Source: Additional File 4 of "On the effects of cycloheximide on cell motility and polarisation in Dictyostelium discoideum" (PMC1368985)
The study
The authors treat Dictyostelium amoebae with cycloheximide, an inhibitor of protein synthesis, and test what it does to uptake from the surroundings, movement, cell polarity and the response to the chemoattractant cAMP.

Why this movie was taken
It is the treated half of a pair with and without cycloheximide. Wild-type Ax2 amoebae expressing GFP-tagged actin were starved until aggregation-competent, given caffeine for 10 minutes to quieten their own cAMP signalling, washed, settled on a chambered coverglass and kept in 2 mM cycloheximide for 1 hour. They were then challenged, still in the drug, with a micropipette containing 1 μM cAMP, held in a micromanipulator and entering from the right. Single panel: a confocal section of actin-GFP (green) merged with the DIC image (described as grey in the paper, but blue in this file). Frames are 2 s apart; the printed clock runs from 0 to 3 min 30 s. Printed scale bar 7 µm.

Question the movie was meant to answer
How is actin distributed in a cycloheximide-treated cell while a cAMP-filled micropipette is nearby, and does that distribution change over time?

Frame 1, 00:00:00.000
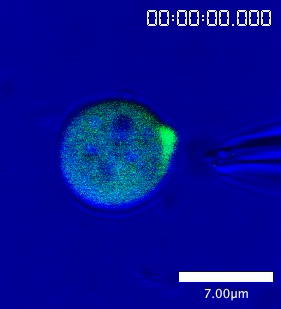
This starved Dictyostelium amoeba should be equipped to chase cAMP: in other work on aggregation-competent cells, surface cAMP receptors act through G proteins to promote Arp2/3-driven actin assembly on the side nearest the source, while myosin II restrains the flanks and rear and pulls the back in. Such cells are normally elongated and crawl by repeatedly renewing a front pseudopod. After an hour without protein synthesis, the question is whether the existing proteins can still sense direction, build actin there, and turn that into polarity and movement.

The cell is nearly spherical, about 8 µm across, with no tapered front or tail, so whole-cell polarity looks lost. Yet its actin is strongly asymmetric: actin-GFP is concentrated in one small, blunt bulge on the side facing the pipette, whose tip lies only 2–3 µm away, while the rest of the cortex shows no comparable enrichment. The diffuse signal through the cytoplasm is probably mostly unpolymerised actin, and the dim patches are probably vacuoles or other organelles that exclude it. The bulge is most likely a cAMP-induced, F-actin-rich protrusion, but the tag does not separate filaments from monomers, and one frame cannot exclude a spontaneous cap that preceded the pipette.

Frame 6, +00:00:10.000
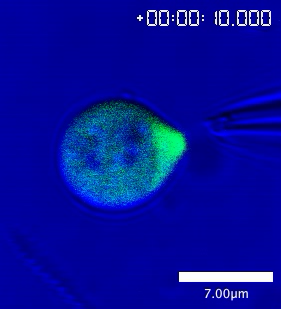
The cell is building its protrusion further on the pipette side, so after an hour in cycloheximide it still has enough actin and assembly machinery to push membrane outward. The tip advances about 0.6 µm, most of it in the first 4 s and the rest by 6 s, then stalls while the actin-rich zone behind it stays broad. That zone has roughly doubled in depth, more than tripled in area, and spread along the neighbouring cortex towards the pipette's original axis, turning the blunt bulge into a broad cone.

Such fast growth probably reflects Arp2/3-driven polymerisation from existing monomers, with receptor signalling biasing where it occurs. The spread towards the source favours guidance over a passive cap, though spontaneous growth remains possible. Membrane tension or loss of assembly drive could explain the stall.

The rear has not moved, so this is protrusion without locomotion. The pipette shifts sideways by about 2.5 µm only between 8 and 10 s, giving a new test: will the actin follow?

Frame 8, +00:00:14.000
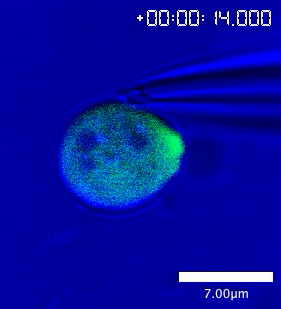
The cell is dismantling part of its actin cap while keeping the tip, so the cap is turning over rather than being a fixed deposit. From 10 to 14 s, actin-GFP fades from the deep base of the protrusion and from the flank away from the pipette's new position. The strongest signal shrinks to the blunt tip, with a weaker band along the flank towards the new source. The tip itself hardly moves, and the rear stays put.

The loss was under way by 12 s, before the pipette's largest move. Probably filaments are depolymerising where receptor signalling has weakened, though a spontaneous decline would look similar.

Between 12 and 14 s the pipette swings beside cortex roughly 80° from the cap, but no new cap appears there yet. In other work, actin responses to cAMP take several seconds, so this is too early to call a failure. The lopsided remnant hints at reorientation; a new cap beside the pipette would be stronger evidence.

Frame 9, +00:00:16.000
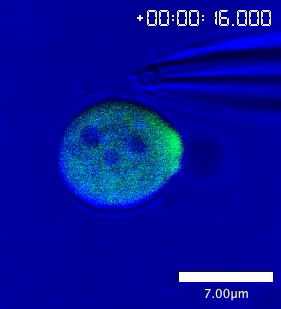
The cell keeps paring down its old actin cap without yet building a new one beside the pipette. The deep part of the bright zone continues to thin, leaving a shallow crescent just under the membrane, and the blunt tip flattens slightly. This fits filaments disassembling behind the edge faster than new assembly replaces them, with cortical tension perhaps pressing the bulge flat. Internal organelles are also better resolved, so a small focal shift could account for some of the thinning.

The crescent shows no clear step towards the source: the band on the pipette-side flank is fainter, while some actin-GFP persists on the far flank. That weakens the earlier hint of reorientation.

Meanwhile the pipette has backed off from almost touching the cell to about 2 µm away, still roughly 70° from the cap. The nearby cortex was therefore closely exposed only briefly, and its lack of a cap still cannot be called a failure to respond.

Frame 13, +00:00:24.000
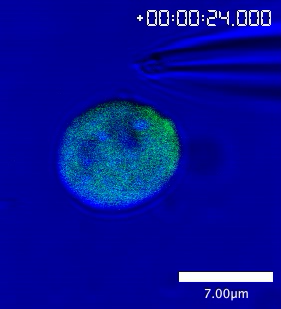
The cell has largely taken down its old cap and now keeps actin mainly on the pipette-facing shoulder, the first reasonable sign of reorientation. Between 16 and 20 s, the crescent fades and breaks into two weak remnants as the blunt bulge flattens, its tip retreating about 0.25 µm. By 22 s the shoulder remnant forms a slight bump; by 24 s the opposite one is nearly gone, while weak actin-GFP extends along the cortex towards the pipette.

Disassembly probably dominates, with renewed assembly on the shoulder. That comes 6–8 s after the pipette swung over, a plausible delay for cAMP-induced actin polymerisation. The focus has moved only some 20° and still sits about 50° from the pipette's direction, so selective survival of one cap edge could also explain it. The pipette backs off another 0.7 µm after 22 s, too late to have caused the fading. The cell body stays put: actin can be redistributed without new protein, but no locomotion follows yet.

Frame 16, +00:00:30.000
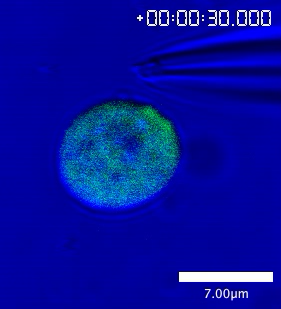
The cell is now building actin on cortex closer to the pipette, so the reorientation looks real. Where only weak actin-GFP extended along the cortex at 24 s, a distinct patch appears by 26 s and persists to 30 s, raising a low bump beside the older shoulder focus. The two foci merge into a continuous shallow band, now strongest at or near its pipette-side end, some 25–30° from the pipette's direction instead of about 50°.

Brightening in place favours new assembly over the survival of one old cap edge that I left open earlier. Probably receptor signalling is recruiting existing monomers and Arp2/3 in small steps next to already active cortex, rather than starting a separate front opposite the pipette. A spontaneous wave creeping along the cortex could look similar.

The pipette has barely moved, so the source is steady. The bump remains shallow and the rear stays put: actin is shifting towards the source, without elongation or locomotion yet.

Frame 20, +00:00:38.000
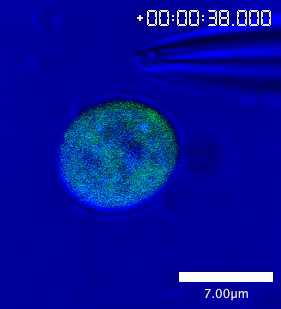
The cell is taking down its newest actin patch without turning it into a pseudopod. The older shoulder focus fades first, by 32–34 s, leaving the patch nearer the pipette as the strongest site until 34 s. That patch then dims too, and by 36 s its bump has sunk back into a smooth, round outline. It lasted roughly 8–10 s, so assembly was probably a short burst, with disassembly and cortical tension then winning.

What remains at 38 s is a weak remnant of that patch, still about 30° off the pipette's direction. The cortex directly facing the source carries no more actin-GFP than the rest of the rim; it only looks stronger because DIC shading darkens that edge. The stepwise shift I described has therefore stopped short of the source. A weakly focused response to cAMP that has run out fits this, but residual spontaneous activity would look similar.

The pipette retreats another 0.7 µm only after 36 s, too late to explain the fading. The rear has still not moved.

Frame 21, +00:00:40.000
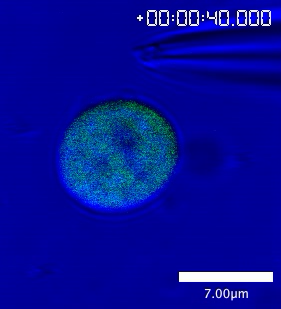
The cell continues to disassemble its cortical actin and is close to an unpolarised state. In these 2 s the last remnant, on the shoulder about 30° from the pipette's direction, dims almost to the level of its neighbours. The rim facing the pipette holds no more actin-GFP than the rim elsewhere, so no actin asymmetry towards the source is left. No new focus or bump appears, and the outline stays round and in place, so filament loss probably still outpaces assembly.

The pipette withdraws about another 0.4 µm, leaving a gap of roughly 3.5 µm. The fading began before this retreat, but a weaker stimulus could now help keep assembly low. Adaptation of the signalling pathway, or the end of a spontaneous burst, would look similar.

Inside, the dark, actin-poor areas are rearranged and two small bright granules are lost from view. Organelles are probably still moving, although a slight focal change could do the same.

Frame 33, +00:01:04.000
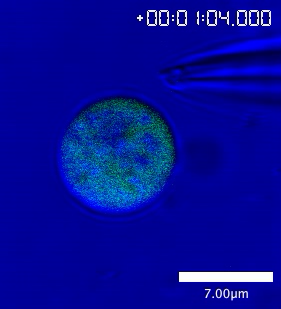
The cell has settled into a quiet, unpolarised state and is rounding up further. The slightly angular shoulder left by its old protrusions smooths away by about 48–52 s, giving a nearly circular outline. This probably reflects cortical tension working without a local actin push against it. Actin-GFP is spread evenly around the rim, and the cortex facing the pipette is no richer than the flanks; any impression of a band there comes from the dark DIC edge. No focus or bump forms.

The pipette stays about 3.5 µm away until 60 s, so a steady source at this distance does not sustain a cap. In other work, Dictyostelium adapts to uniform cAMP but keeps responding to gradients; here the gradient may be too shallow, or the earlier bursts may have been spontaneous.

Shifting actin-poor areas inside suggest that organelles are still moving, so the cell is not inert. Between 60 and 64 s the pipette swings about 20° back towards the old shoulder and closes to roughly 2.5 µm. No new cap is visible yet, but it is too early to judge.

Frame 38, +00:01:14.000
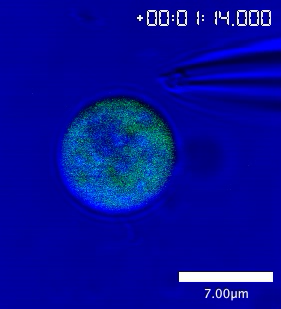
The cell still makes no actin cap, although the pipette has now been on its new side for at least 10 s, longer than the 6–8 s that preceded the earlier shoulder patch. The tip even creeps closer, to a gap of about 2 µm. By 72–74 s the cytoplasm beneath the old shoulder holds slightly more actin-GFP than it did at 64 s, but it is only as bright as the cytoplasm on the far flank, and an actin-poor area has just moved away from it. Cytoplasm shifting as organelles make room is therefore a better reading than new assembly.

No bump forms, and the round outline and rear stay put. This weakens the idea that distance alone kept the cell quiet. Adaptation, a shallow gradient or low responsiveness in the drug remain possible.

Internal movement probably continues without polarity: actin-poor areas keep rearranging, and a small faint one appears just under the cortex facing the pipette from about 66 s. It is probably a vacuole.

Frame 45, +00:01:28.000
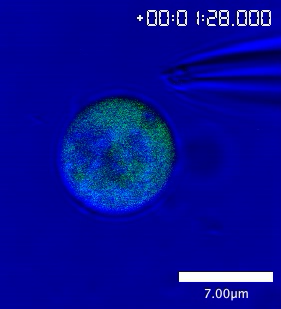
The cell still converts cAMP exposure into, at most, a weak actin asymmetry. A slight actin-GFP excess now reaches the rim of the old shoulder, some 45° from the pipette's direction, and lasts through the interval, so it is more than frame-to-frame flicker. It forms no sharp cap, and the outline stays round and in place. Any extra polymerisation probably remains too weak or too diffuse to overcome cortical tension, and cytoplasm displaced by organelles could account for part of it.

Just under the cortex facing the pipette, the small, round actin-poor compartment darkens and enlarges from about 80 s and remains at 88 s. It is probably a vacuole, perhaps part of the contractile vacuole system, and it interrupts the actin signal there, so some of the apparent patchiness comes from organelles. The larger actin-poor areas also shift, suggesting continued internal movement.

The pipette backs off about 0.5 µm, mainly after 84 s, too late to explain the preceding lack of a cap. Proximity to the source alone is therefore not enough to trigger a strong response in this drugged cell.

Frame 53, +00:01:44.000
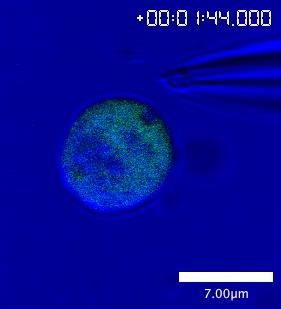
The cell's clearest activity is now inside it: the small actin-poor compartment under the pipette-facing cortex grows, while no actin cap forms. It widens from about 0.8 to 1.2 µm, darkens, and by 1:38–1:44 sits against the cell edge. This sustained swelling strengthens my vacuole reading and fits a contractile vacuole filling with water before it discharges, though a focal shift could exaggerate it and no discharge is seen. If so, water handling still works after an hour in cycloheximide.

Actin-GFP stays only broadly and weakly stronger on the pipette-facing half, on both sides of the vacuole, even as the tip drifts back to roughly 2 µm away. The lack of signal at the cortex nearest the pipette partly reflects the vacuole displacing cytoplasm.

At 1:42–1:44 the outline is slightly less round, with flatter flanks and one edge drawn in about 0.2 µm. The cortex may be stirring, but nothing protrudes and the cell has not moved.

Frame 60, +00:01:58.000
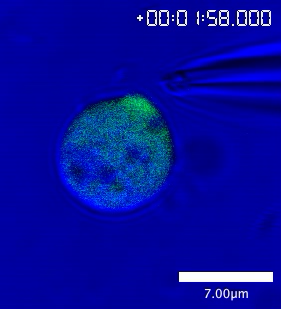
The cell has fired a new burst of actin assembly on the side facing the pipette, its best-aligned cap since the pipette first swung over. Actin-GFP begins to gather beside the vacuole at 1:46, is a distinct patch by 1:48, and by 1:52 has pushed out a blunt bump. By 1:58 this is a cap about 2.5 µm wide, centred within roughly 10° of the pipette's direction, that has advanced about 0.7 µm, as far as the first protrusion did. Growth is fast at first; later the cap mostly broadens, away from the vacuole.

The pipette barely moves, so no new displacement triggered this. Probably receptor signalling biases where an excitable actin network fires, without fixing when, which would explain the long quiet spell. A spontaneous burst remains possible, but the alignment makes it less likely. General unresponsiveness in the drug now looks unlikely: the machinery was available but silent.

The vacuole lies just beside the cap, slightly displaced and less distinct, with no clear discharge. The rear stays put, so there is still no locomotion.

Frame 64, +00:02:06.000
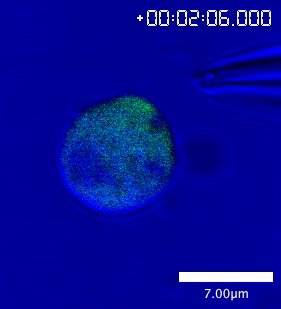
The cell is dismantling its best-aligned cap after about 15–20 s, again without turning it into a pseudopod. The cap stays bright until 2:02 but is already becoming a shallower crescent. It dims clearly by 2:04, and by 2:06 only a weak focus remains beside the vacuole, about 10–15° from the pipette's direction. The blunt bump blends into the outline with little retreat of its tip, so assembly has probably fallen below filament disassembly.

The pipette withdraws by about 2.4 µm only between 2:04 and 2:06, so its retreat did not start the fading. This favours a self-limiting burst, perhaps ended by local inhibition in the excitable actin network, though adaptation to cAMP would look similar. The weaker stimulus may now hasten the loss.

The vacuole becomes distinct again, so its earlier dimming was not a discharge. A second actin-poor area moves towards the neighbouring flank, probably organelle transport, while the rear stays put.

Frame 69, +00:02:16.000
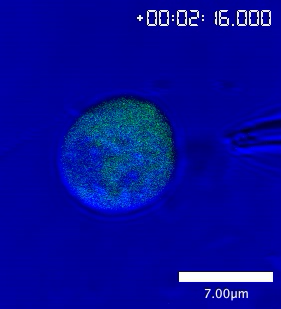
The cell has finished dismantling its cap and has probably emptied its vacuole. The actin-poor compartment under the pipette-facing cortex is distinct at 2:06 and gone by 2:08, with actin-GFP filling its place and nothing similar reappearing there by 2:16. After slow swelling, such abrupt loss beside the membrane fits contractile vacuole discharge, so water expulsion probably still works in the drug; slipping out of the optical section is the main alternative.

The last actin focus fades into a broad, weak excess by about 2:10, and the shoulder it left slowly softens, consistent with continued filament disassembly under cortical tension.

Between 2:06 and 2:08 the pipette swings about 40° around the cell, keeping a gap of nearly 4 µm. After 8–10 s, no new focus or bump has formed opposite it. The earlier shift took 6–8 s to begin but followed much closer exposure, and the network may still be refractory after its burst. The second actin-poor area drifts back inward, while the cell stays put.

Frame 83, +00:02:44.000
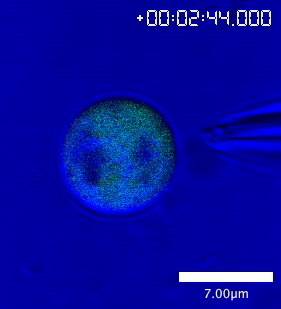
The cell returns to a round, quiet state even as the cAMP source comes closer. A weak actin-GFP rim still marks the old shoulder at 2:20, but by 2:26 it has faded into a broad excess on the pipette-side half. The shoulder smooths away, and by 2:30 the outline is nearly circular. Cortical tension has probably erased the last bulge once filament assembly there fell.

Between 2:20 and 2:22 the pipette closes from nearly 4 µm to about 2 µm and stays near. At least 22 s later no new cap or bump has formed, so the greater distance I mentioned no longer explains the silence. A long refractory phase, adaptation or chance timing remain possible: the last quiet spell lasted over a minute before a burst.

Inside, the actin-poor area away from the pipette becomes darker, while another shifts towards the pipette-facing side, still well beneath the cortex. By excluding cytoplasm from the far side, the first probably accounts for part of the actin excess on the near one. Organelles are probably still moving, though focus could contribute; the cell itself goes nowhere.

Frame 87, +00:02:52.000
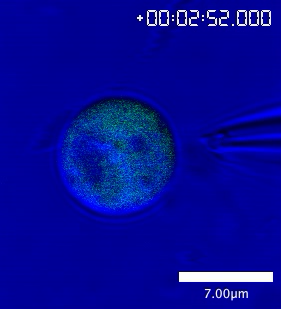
The cell stays in its quiet, rounded state, with no new actin burst even though the pipette has now been about 2 µm away for some 30 s. Actin-GFP remains only a broad, weak excess, strongest on the flank where the old shoulder lay rather than at the cortex facing the tip. DIC shading on that side may exaggerate it. Without a sharp focus or bump, there is probably too little new filament assembly to push against cortical tension. A refractory or adapted network and chance timing remain equally possible.

The interior is still changing. The actin-poor area nearer the pipette fades by 2:48, then a compact round one about 1 µm across stands out by 2:52, slightly further inward, with a smaller one nearer the cortex. The large area opposite becomes broader and less dark. Vacuoles or other organelles are probably moving through the optical section. Neither small compartment touches the membrane, so a refilling contractile vacuole is only a guess.

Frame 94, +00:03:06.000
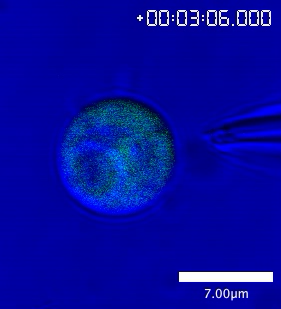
The cell keeps its actin network quiet, and its clearest activity is again a vacuole-like compartment moving to the cortex. Actin-GFP opposite the pipette only flickers: it looks slightly stronger within about 15° of the tip's direction at 3:06, but not consistently in the frames before, and it raises no bump. New assembly there is not established, even though the tip has been about 2 µm away for some 44 s. A refractory network or chance timing could still explain the silence.

The compact actin-poor compartment on this side moves outwards from 2:54 and by 3:00–3:02 merges with the cell edge, about 15° from the pipette's direction. By 3:06 it is almost gone, leaving only a faint notch at the membrane. Docking followed by loss is how a contractile vacuole would discharge, but the compartment also blurs on the way, so slipping out of focus could mislead.

The large area opposite becomes rounder, consistent with continuing organelle rearrangement, while the cell stays round and in place.

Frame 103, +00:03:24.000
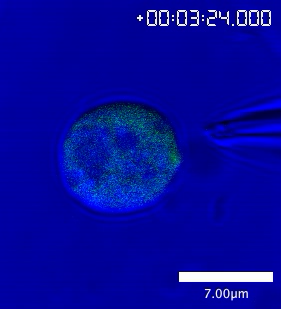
The cell has fired another localised burst of actin assembly on its pipette-facing side, ending a quiet spell of more than a minute. A small actin-GFP focus starts at about 3:22, is clear by 3:24, sits roughly 20° from the pipette's direction and pushes out a pointed bump. The tip has stayed 2–2.5 µm away, so a steady source again seems to bias where the network fires without setting when. A spontaneous burst remains possible, but it is the second in a row near the source.

The cortex changes first: from 3:14 to 3:20 the outline becomes boxier as one flank draws in by about 0.4 µm, narrowing the body, while the pipette-facing side advances slightly. Similar but smaller flattening preceded the burst at 1:46, so myosin-driven tension or loosening of the cortex may accompany firing, though a focal shift could contribute.

A small actin-poor compartment also grows at the cell edge from about 3:10, some 35–40° from the new focus. The earlier burst likewise fired beside a swelling compartment, which may be coincidence. The rear hardly moves.

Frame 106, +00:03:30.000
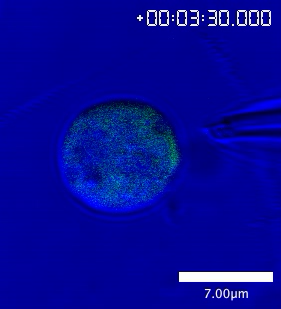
The cell spreads its new actin burst along the cortex instead of driving it outward. The small focus of 3:24 broadens by 3:28 and by 3:30 is a shallow crescent about 2.5 µm long. Its centre has shifted from roughly 20° to 10° off the pipette's direction, although the tip has barely moved. Filament assembly is probably recruiting neighbouring cortex, most strongly toward the source, but a spontaneous lateral wave could look similar. The pointed bump meanwhile blunts into a nearly round outline without advancing, so cortical tension probably still contains the push.

The small actin-poor compartment at the cell edge, just beyond the pipette-side end of the crescent, keeps growing to 3:30. It is perhaps a vacuole filling, though focus could contribute.

The recording ends with this cap still present, so its fate is unknown. Over three and a half minutes, this drugged cell's actin distribution kept changing: it assembled and dismantled caps, often biased toward the source, yet never elongated or crawled. In this cell, existing proteins support local actin bursts but not sustained polarity; this recording alone cannot attribute that failure to cycloheximide.

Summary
In other work, starved Dictyostelium sense cAMP through surface receptors that bias Arp2/3-driven actin assembly toward the source, while myosin II restrains the rest of the cortex. This cycloheximide-treated cell still assembled actin locally but stayed round and in place. At 0:00 it carried a bright actin-GFP cap facing the pipette, which pushed out about 0.6 µm by 0:06 and then broke down. After the pipette swung aside, weaker actin foci appeared stepwise closer to it (0:22–0:30), stopped about 30° short, and faded by 0:40. A quiet minute followed, even with the tip about 2 µm away. A well-aligned cap then formed (1:46–1:58), pushed out about 0.7 µm and was largely dismantled by 2:06. After another quiet spell, a smaller focus fired by 3:24 and spread toward the source by 3:30. Probably receptor signalling biases where an excitable actin network fires, while cortical tension and filament disassembly keep each burst from becoming a lasting front.

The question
Actin-GFP was mostly diffuse through the cytoplasm, with actin-poor organelle areas, and intermittently concentrated in one small cortical cap on the pipette-facing side. So yes, the distribution changed: a cap at 0:00–0:22 that gave way to a weaker, shifting patch until about 0:36, then caps at 1:48–2:04 and 3:24–3:30, alternated with states lacking a cap (0:40–1:44, 2:26–3:20). In the first quiet minute the rim facing the pipette held no more actin-GFP than the rest. The movie answers this clearly for this cell. It only partly shows that cAMP directs the caps: the shift at 0:22–0:30 and the alignment at 1:58 support guidance, but bursts did not track pipette distance, and spontaneous firing remains possible. The paired untreated cell looks very different: it is irregular to elongated and sends broad, actin-rich pseudopods toward the pipette in several successive positions. That fits a loss of polarity in the drug, but it is one cell per condition. GFP across this cell fell by about half, consistent with bleaching; relative to the cytoplasm the second cap was about as bright as the first, and the last only somewhat weaker.

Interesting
First, actin fires in bursts lasting roughly 10–20 s, separated by quiet spells of over a minute despite a nearby source. This could mean an excitable network with cAMP-biased firing. I am moderately confident in the bursts, less in the mechanism. Image many drugged cells with and without cAMP, using LimE-GFP for filaments and a PIP3 or Ras-activity reporter.

Second, an actin-poor compartment appeared under the cortex at about 1:06, swelled from 1:20 and vanished between 2:06 and 2:08, consistent with contractile vacuole discharge. Its lifetime of about 60 s lies within mean values for wild-type vacuoles in water, roughly 34–118 s depending on the method (PMC7262877). A second one grew at the edge from 3:10, and both later bursts fired near such a compartment, perhaps by chance. Confidence is moderate for discharge and low for a link to actin. Use dajumin-GFP or a membrane dye with z-stacks, and vary osmolarity.

Third, the outline flattened just before two bursts (1:40–1:44 and 3:14–3:20). Cortical tension or loosening might help trigger firing, or both might share a cause. Confidence is low, with only two instances. Image myosin II with actin, measure tension by micropipette aspiration, and test myosin-II-null cells.

